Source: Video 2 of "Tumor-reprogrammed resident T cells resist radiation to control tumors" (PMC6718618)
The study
The authors ask what local radiotherapy does to T cells already inside mouse tumours. Panc02SIYCerulean pancreatic cancer cells grow in dorsal skin window chambers in T cell reporter mice (Lck-EYFP in most experiments). The body, but not the shielded tumour, gets 8 Gy to deplete peripheral T cells. Bone marrow is reconstituted, then activated EGFP+ 2C CD8+ T cells specific for the SIY tumour antigen are injected. Local irradiation is 20 Gy once or 1.8 Gy five times; control mice get none.

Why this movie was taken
It belongs to the T cell motility analysis in living, anaesthetised mice. Yellow: preexisting EYFP+ T cells. Green: newly infiltrating EGFP+ T cells. One panel, confocal microscopy through the window; the analysed stacks were 21 to 35 µm deep. The clock runs 0:00 to 20:00, read as minutes; 35 frames, so about 35 s apart. The scale bar is unlabelled (50 µm in the related figure). The caption does not give the dose, day or whether this tumour was irradiated.

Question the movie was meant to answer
How do preexisting T cells move in the tumour, and how does this compare with newly infiltrating T cells in the same region?

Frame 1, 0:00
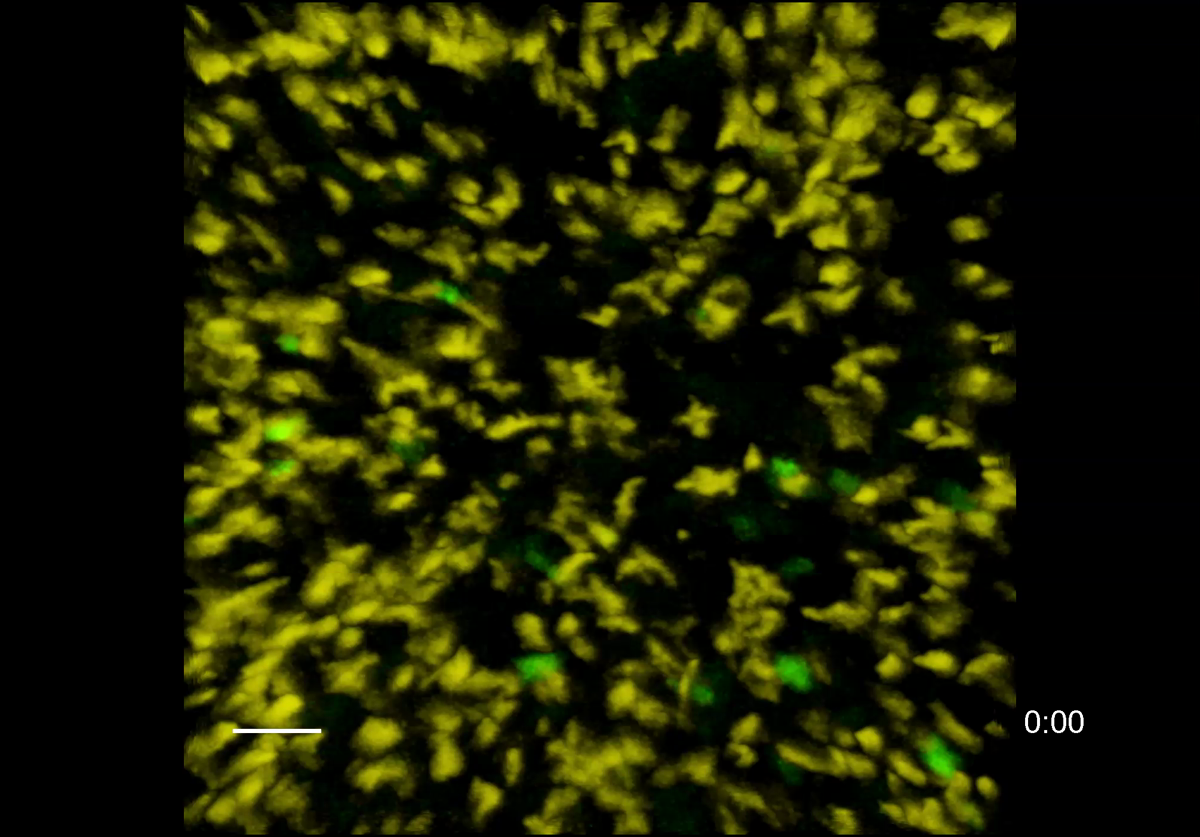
Two generations of T cells share this pancreatic tumour. The preexisting cells, marked by EYFP under the T cell promoter Lck, were inside before the shielded-tumour body irradiation depleted their peripheral counterparts. The newcomers are activated EGFP+ 2C CD8+ cells, all recognising SIY, which must have left the blood to get here. In other tissues, effector T cells crawl by amoeboid movement: actin pushes out the front, myosin squeezes the rear, and the cell slows or stops when its receptor engages antigen. Resident memory T cells in mouse epidermis move more slowly than T cells in the dermis or lymphoid tissue (PMC4099935), but that need not hold in a tumour. The movie tests how the established cells move beside the newcomers, in the same matrix and antigen environment.

At this moment the tumour is heavily populated by preexisting T cells, while only about fifteen EGFP+ cells are scattered singly among them. Many EYFP+ cells near the centre are elongated or irregular, a shape compatible with crawling, and others are rounded. Toward the edges the cells point outward from the centre, as they also do in the study's other movie, so their parallel look at the lower left probably comes from viewing a deep stack in perspective and is no evidence of collagen or a vessel. Unlabelled gaps presumably hold tumour cells, stroma and vessels, none of which is displayed. Newcomers adjoin EYFP+ cells, but overlap through depth could mimic contact. Shape alone cannot show who is moving, and radiation effects cannot be inferred because this tumour's treatment is unstated.

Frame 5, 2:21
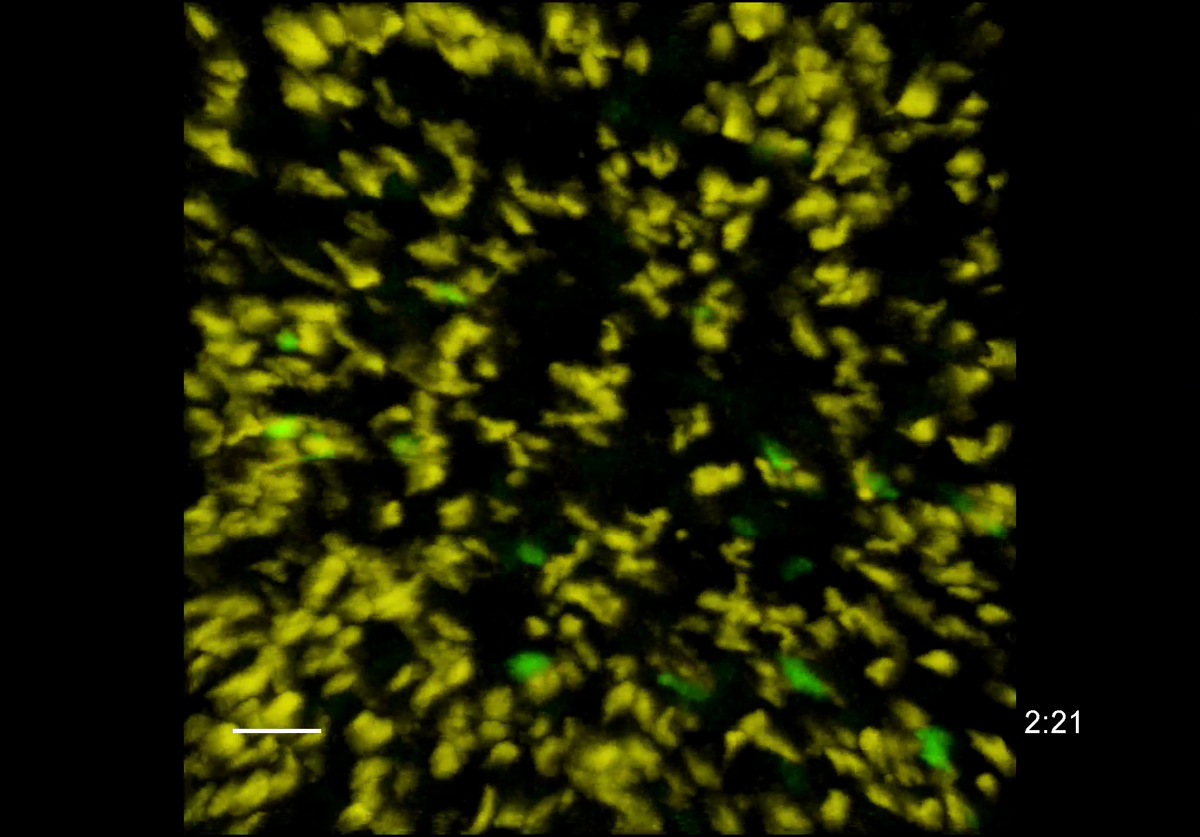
Many preexisting T cells are actively crawling rather than parked in the tumour. Within two minutes much of the EYFP+ population has rearranged: the thin cell bodies beside one newcomer in the left half are gone, and an EYFP+ cell nearer the centre was drawn into a long, thin process at about 0:35 that no longer showed by 1:11. Such quick stretching and shortening fits actin-driven protrusion followed by myosin-driven retraction, although crowding and movement in depth make individual paths hard to follow. Plump EYFP+ cells at the lower left change least.

Newcomers behave unevenly. One EGFP+ cell near the left edge elongated and advanced roughly 20 µm (if the bar is 50 µm), and another on the right moved similarly, about 9 µm/min. Most others stayed within about a cell length, some changing shape in place, like the rounded cell wedged against EYFP+ neighbours. These fixed cells argue against tissue drift. Their arrest might reflect SIY recognition, but adhesion or confinement could do the same; calcium signalling or antigen is not shown.

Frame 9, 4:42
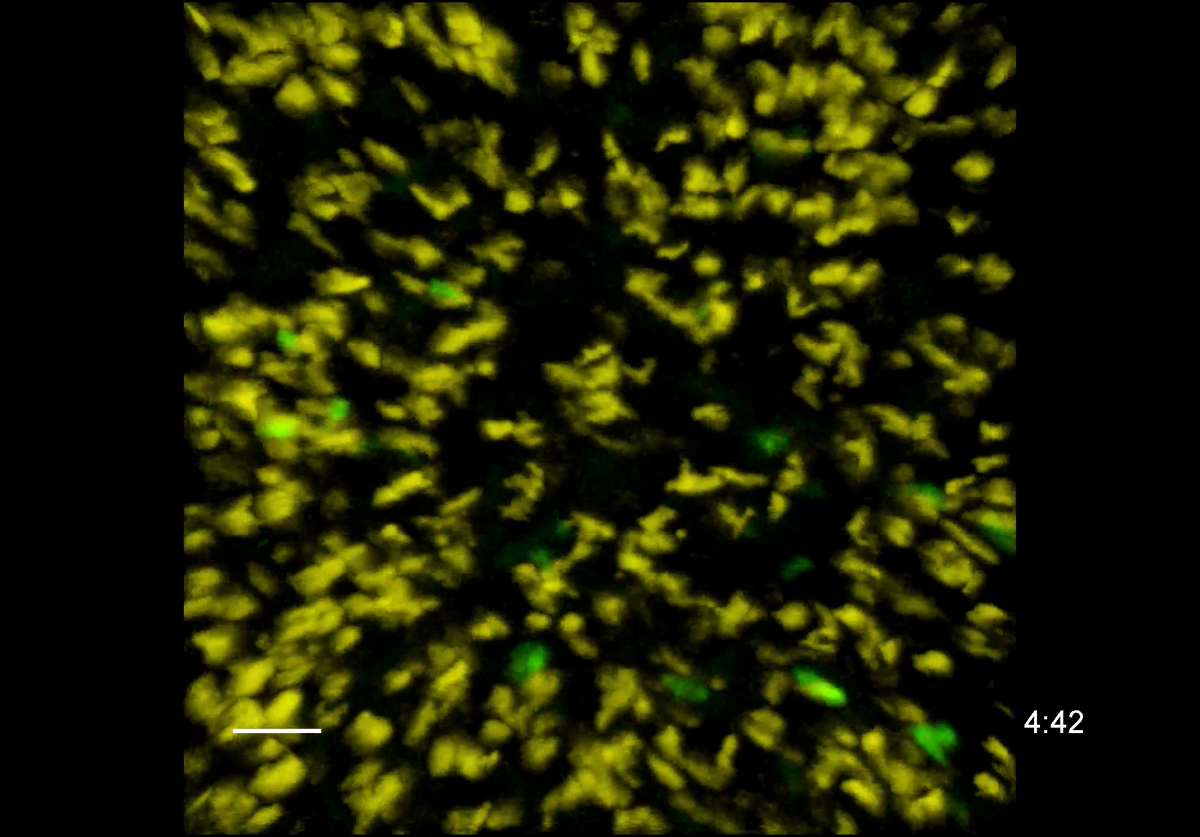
Both generations of T cells mix crawling with staying put. Near the lower left, several plump EYFP+ cells hold their places throughout, while a few cell lengths away a vertical cluster beside a dim newcomer breaks up into flattened, elongated bodies. The dim newcomer changes with them, drawing out into a faint strand about 35 µm long by 4:42. Near the centre, a compact EYFP+ body becomes a strand about 50 µm long, either one cell stretching through a narrow gap or several lined up.

Among newcomers, the EGFP+ cell adjoining a stationary one near the left edge slides steadily past EYFP+ neighbours, covering about 25 µm at roughly 10 µm/min, and another on the right advances similarly. Such neighbours, one moving and one arrested, suggest control within each cell's immediate surroundings, perhaps antigen contact, adhesion or matrix pore size. Other newcomers, including one that rounds up near the centre, remodel without travelling, so cortical activity continues without net migration.

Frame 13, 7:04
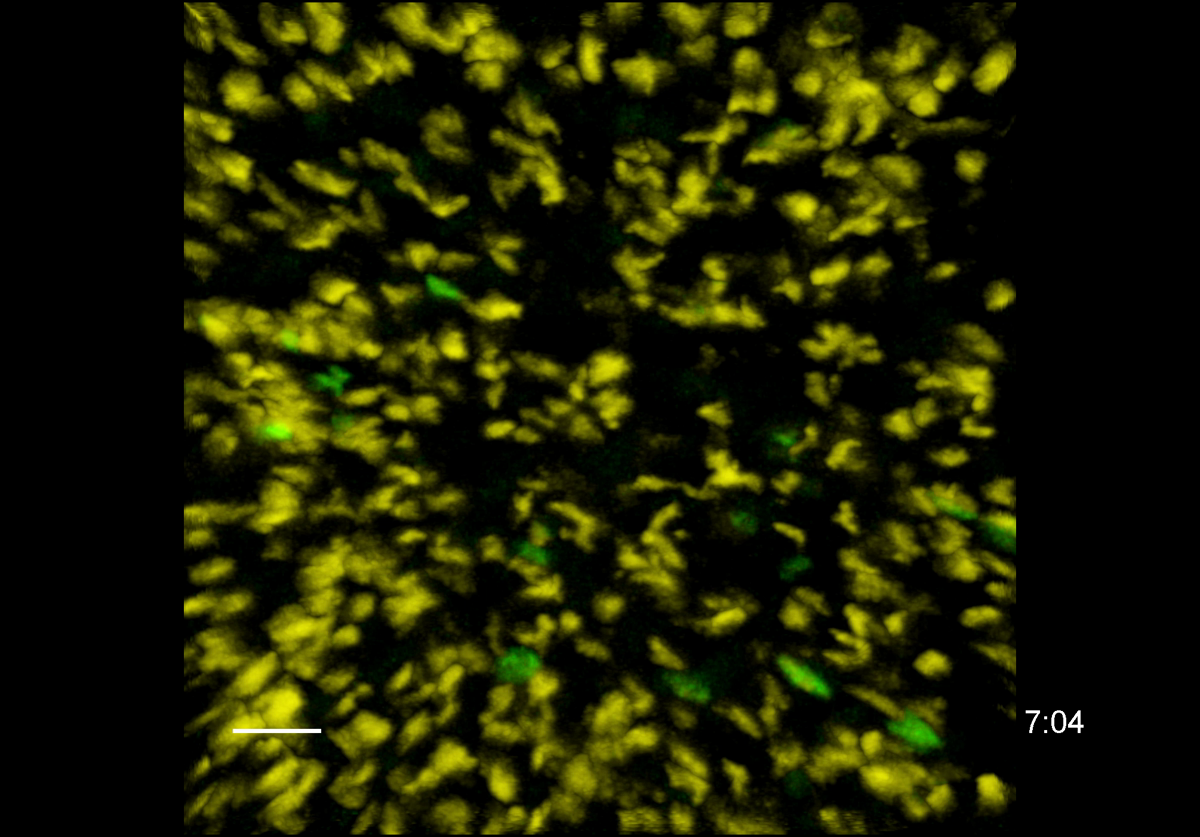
Preexisting T cells keep changing partners while newcomers alternate between probing and travelling. Above the newcomers in the left half, a compact EYFP+ group opens into a ring by about 5:18, then resolves by 5:53 into separate elongated bodies that have spread further apart by 7:04. This suggests several motile cells passing through a shared space rather than a fixed aggregate, though some may have left in depth. Plump EYFP+ cells at the lower left still largely hold position.

The EGFP+ newcomer that had been sliding past EYFP+ neighbours nearly stalls until 5:53, then stretches, veers by roughly 50 degrees and advances about 15 µm in 70 s. It ends branched, probably testing several gaps with competing actin-rich protrusions. A dim EGFP+ patch behind it could be a lagging rear or a second, deeper cell, possibly the newcomer that had faded nearby. Its bright neighbour stays anchored, so pausing and moving are states one cell can switch between, not necessarily fixed cell types.

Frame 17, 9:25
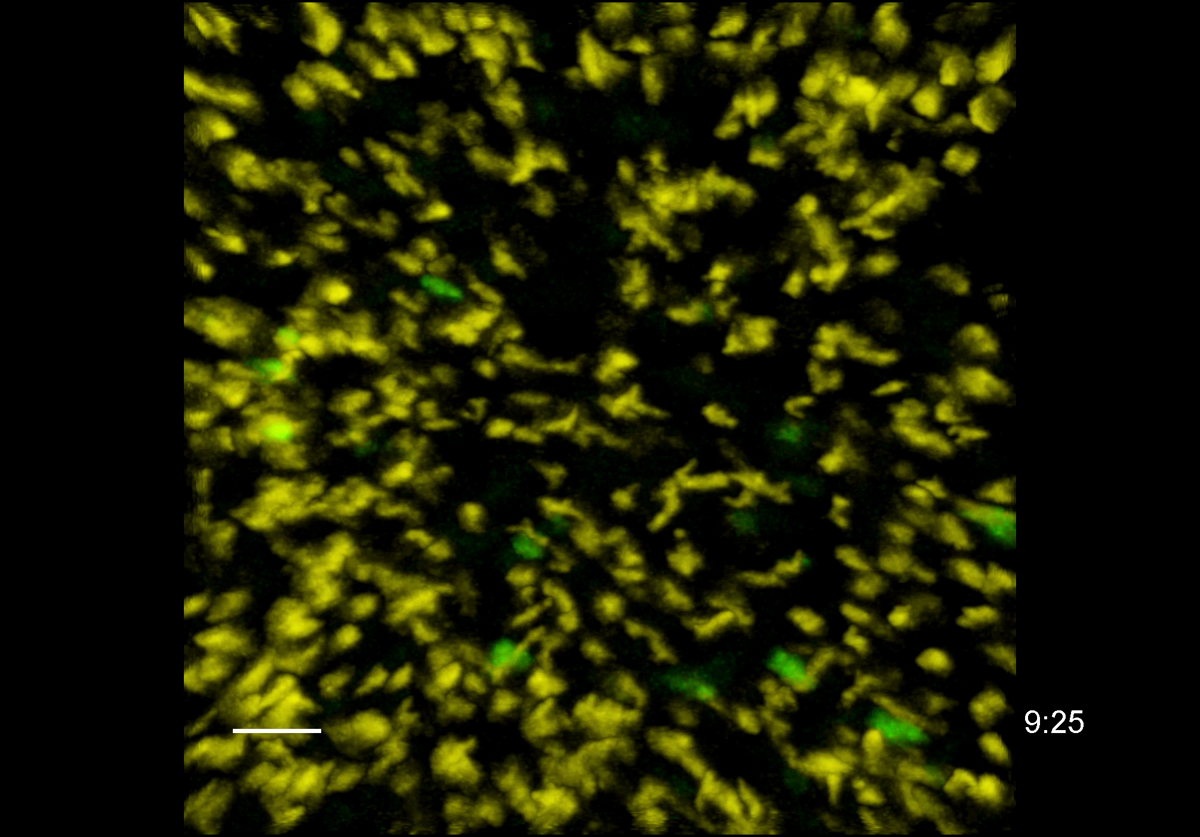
The travelling newcomer breaks out of its probing pause: its competing branches give way to one leading direction, consistent with one actin-rich front winning and myosin pulling in the others. The EGFP+ cell stretches away from its branched position by 7:39, compacts at 8:14, then squeezes among EYFP+ cells and emerges elongated by 9:25. It covers about 35 µm in 2.4 min, roughly 15 µm/min, its fastest stretch so far. It passes between two EGFP+ cells that barely move, so shared antigen specificity does not impose a shared state. The dim patch behind it lingers, then shifts the opposite way, so it is probably a second, deeper newcomer rather than a lagging rear.

Preexisting T cells keep remodelling too. Beside the anchored upper-left newcomer, two EYFP+ bodies converge into a cluster, and a compact central group spreads into elongated bodies. Plump lower-left cells mostly remain, so this generation also stays mixed.

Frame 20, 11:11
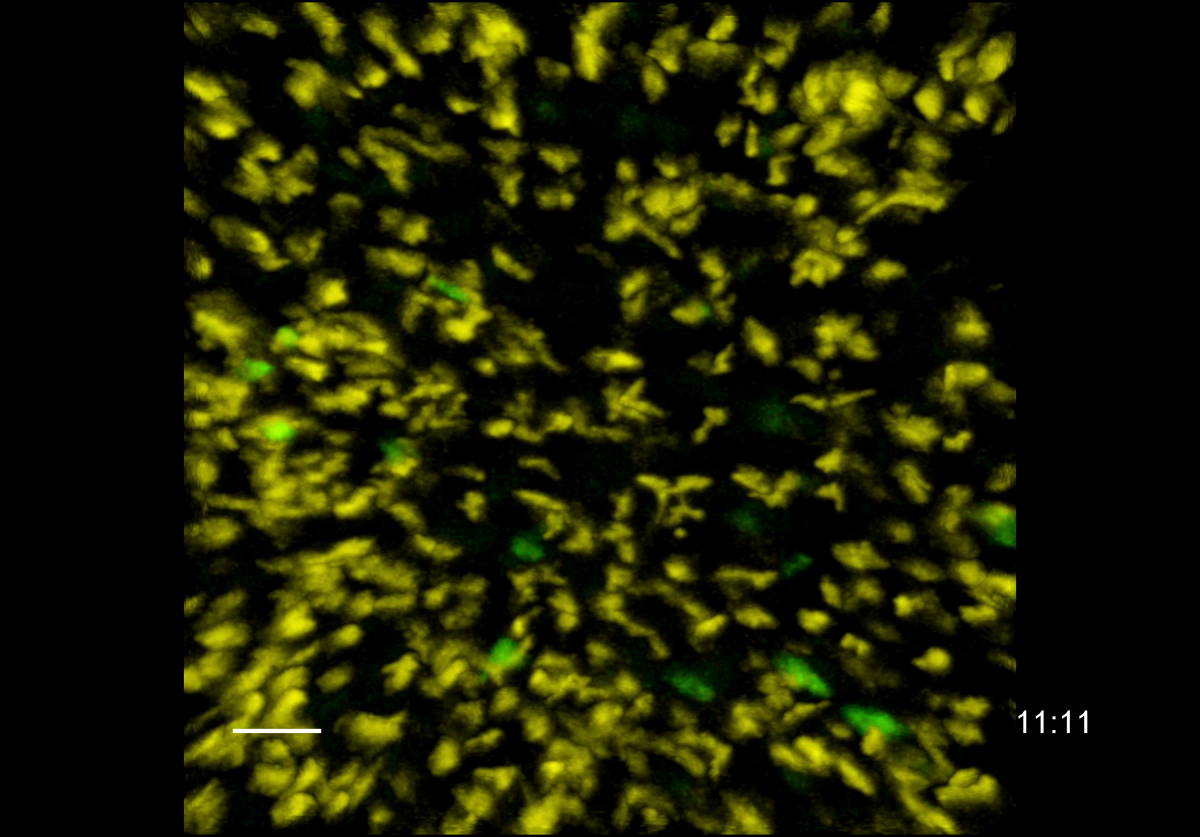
The travelling newcomer drops from fast crawling back to slow probing: after squeezing past its two anchored neighbours, it advances only about 7 µm in 1.8 min, roughly 4 µm/min. It compacts, draws out by 10:36, then compacts again, so actin and myosin probably keep cycling while the cell gains little ground. Antigen contact, a tight gap or crowding could each impose this.

The dim cell behind it keeps going the opposite way, about 14 µm, and brightens, supporting a separate newcomer probably rising from depth. As one traveller slows, another is under way: a dim EGFP+ cell right of centre, which had dawdled, glides about 14 µm at roughly 8 µm/min. At the lower right, one EGFP+ cell glides at about 7 µm/min toward another that elongates; their closeness alone does not show attraction.

Among preexisting T cells, an EYFP+ strand about 75 µm long right of centre splits by 10:00, and its pieces become branched bodies by 11:11, so it was probably several cells in file. Many plump lower-left cells still hold position.

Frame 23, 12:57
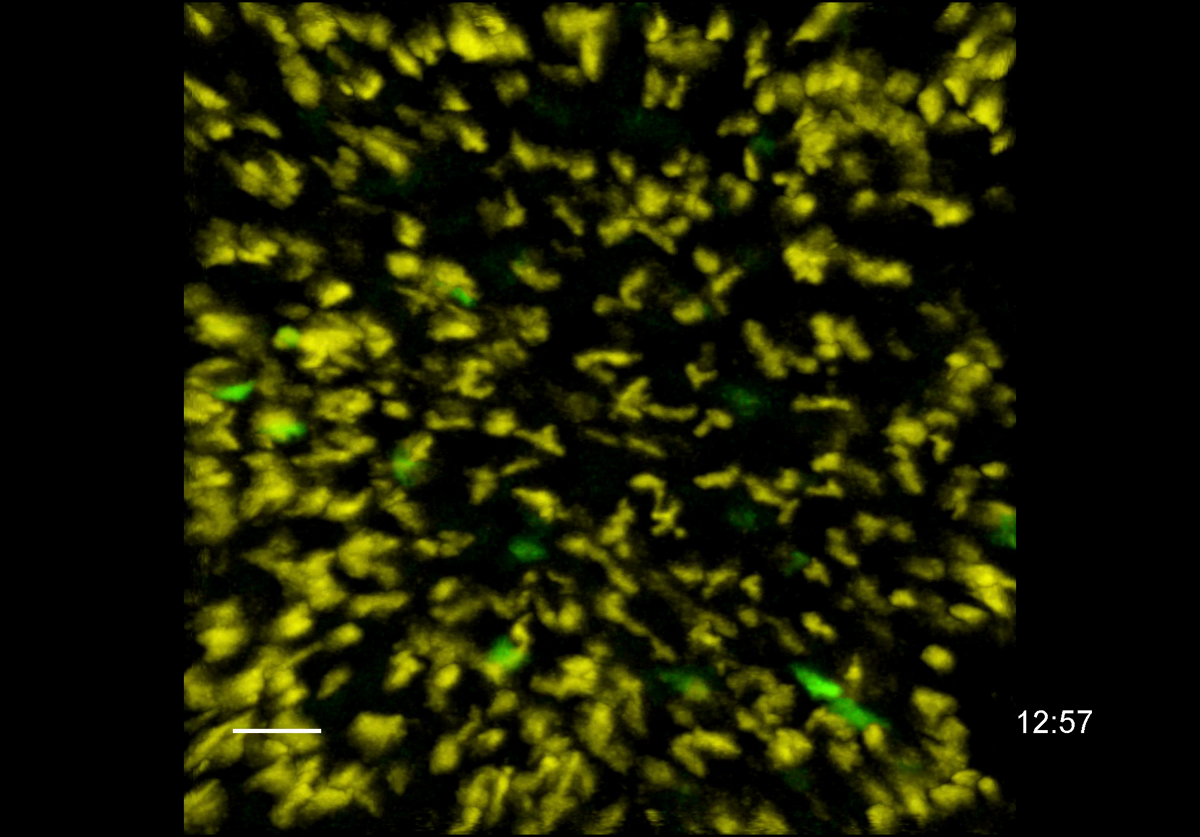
The travelling newcomer re-engages fast crawling after its slow phase, so whatever held it was temporary. It barely advances until 11:46, then draws into a tapered, polarised shape and gains about 10 µm in the next 35 s, followed by another 6–7 µm, consistent with one actin-rich front becoming dominant again. The dim newcomer right of centre also speeds up, gliding about 20 µm at roughly 11 µm/min without a visible pause. The traveller's two anchored EGFP+ neighbours still hold their places; one remains round while the other reshapes.

At the lower right, two newcomers move toward each other and align end to end, their centres closing from about 45 to 26 µm. Both slow after 12:21. They may share a matrix track and be obstructing each other, though depth overlap could mimic contact, and signalling is not shown.

Among preexisting T cells, the dense EYFP+ group at the upper right loosens into a broader arc with a gap beneath it, while thin bodies beside the round anchored newcomer draw into a plumper cluster. Established cells therefore keep exchanging neighbours locally, although many plump lower-left cells remain in place.

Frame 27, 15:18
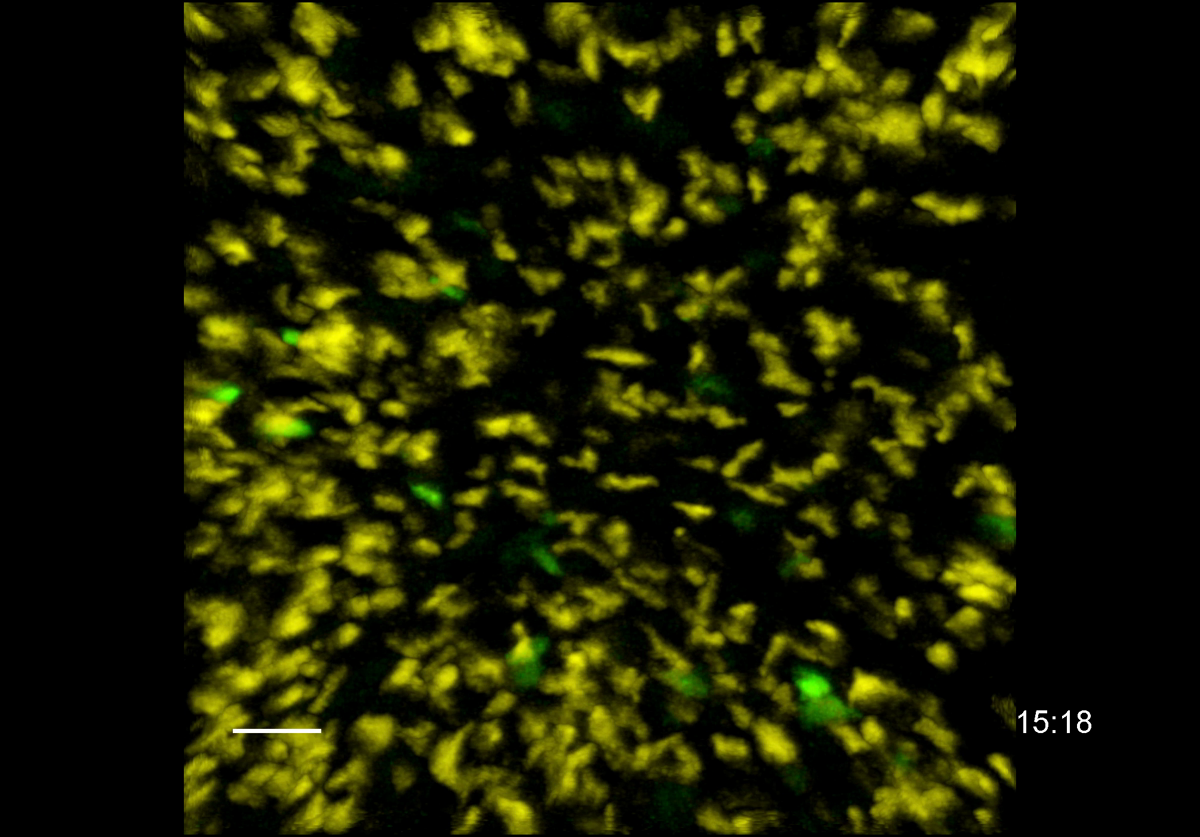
A newcomer frees itself from beside a preexisting T cell while the travelling newcomer stalls again, so arrest remains a reversible, cell-by-cell state. Below the anchored left-hand neighbours, an EGFP+ cell overlapping an EYFP+ body barely moves until 13:32, then draws out and slides clear, gaining about 20 µm overall. The EYFP+ body hardly shifts, so any contact was loose or only apparent through depth; actin-driven protrusion probably pulled the newcomer away. The travelling newcomer shortens and gains only about 4 µm, while the dim one right of centre keeps its course for another 20 µm at about 9 µm/min.

At the lower right, the two aligned newcomers give up their elongated shapes. One crowds up against the other, which rounds up nearly in place; their centres end about 16 µm apart. Mutual blocking or a shared stop cue could explain this.

Separate EYFP+ bodies gather into a second cluster beyond the one touching the round anchored newcomer, while a strand of roughly 75 µm nearby at 14:07 has broken up or shortened by 15:18. The upper-right arc loses its right-hand limb and compacts, so established cells are still regrouping.

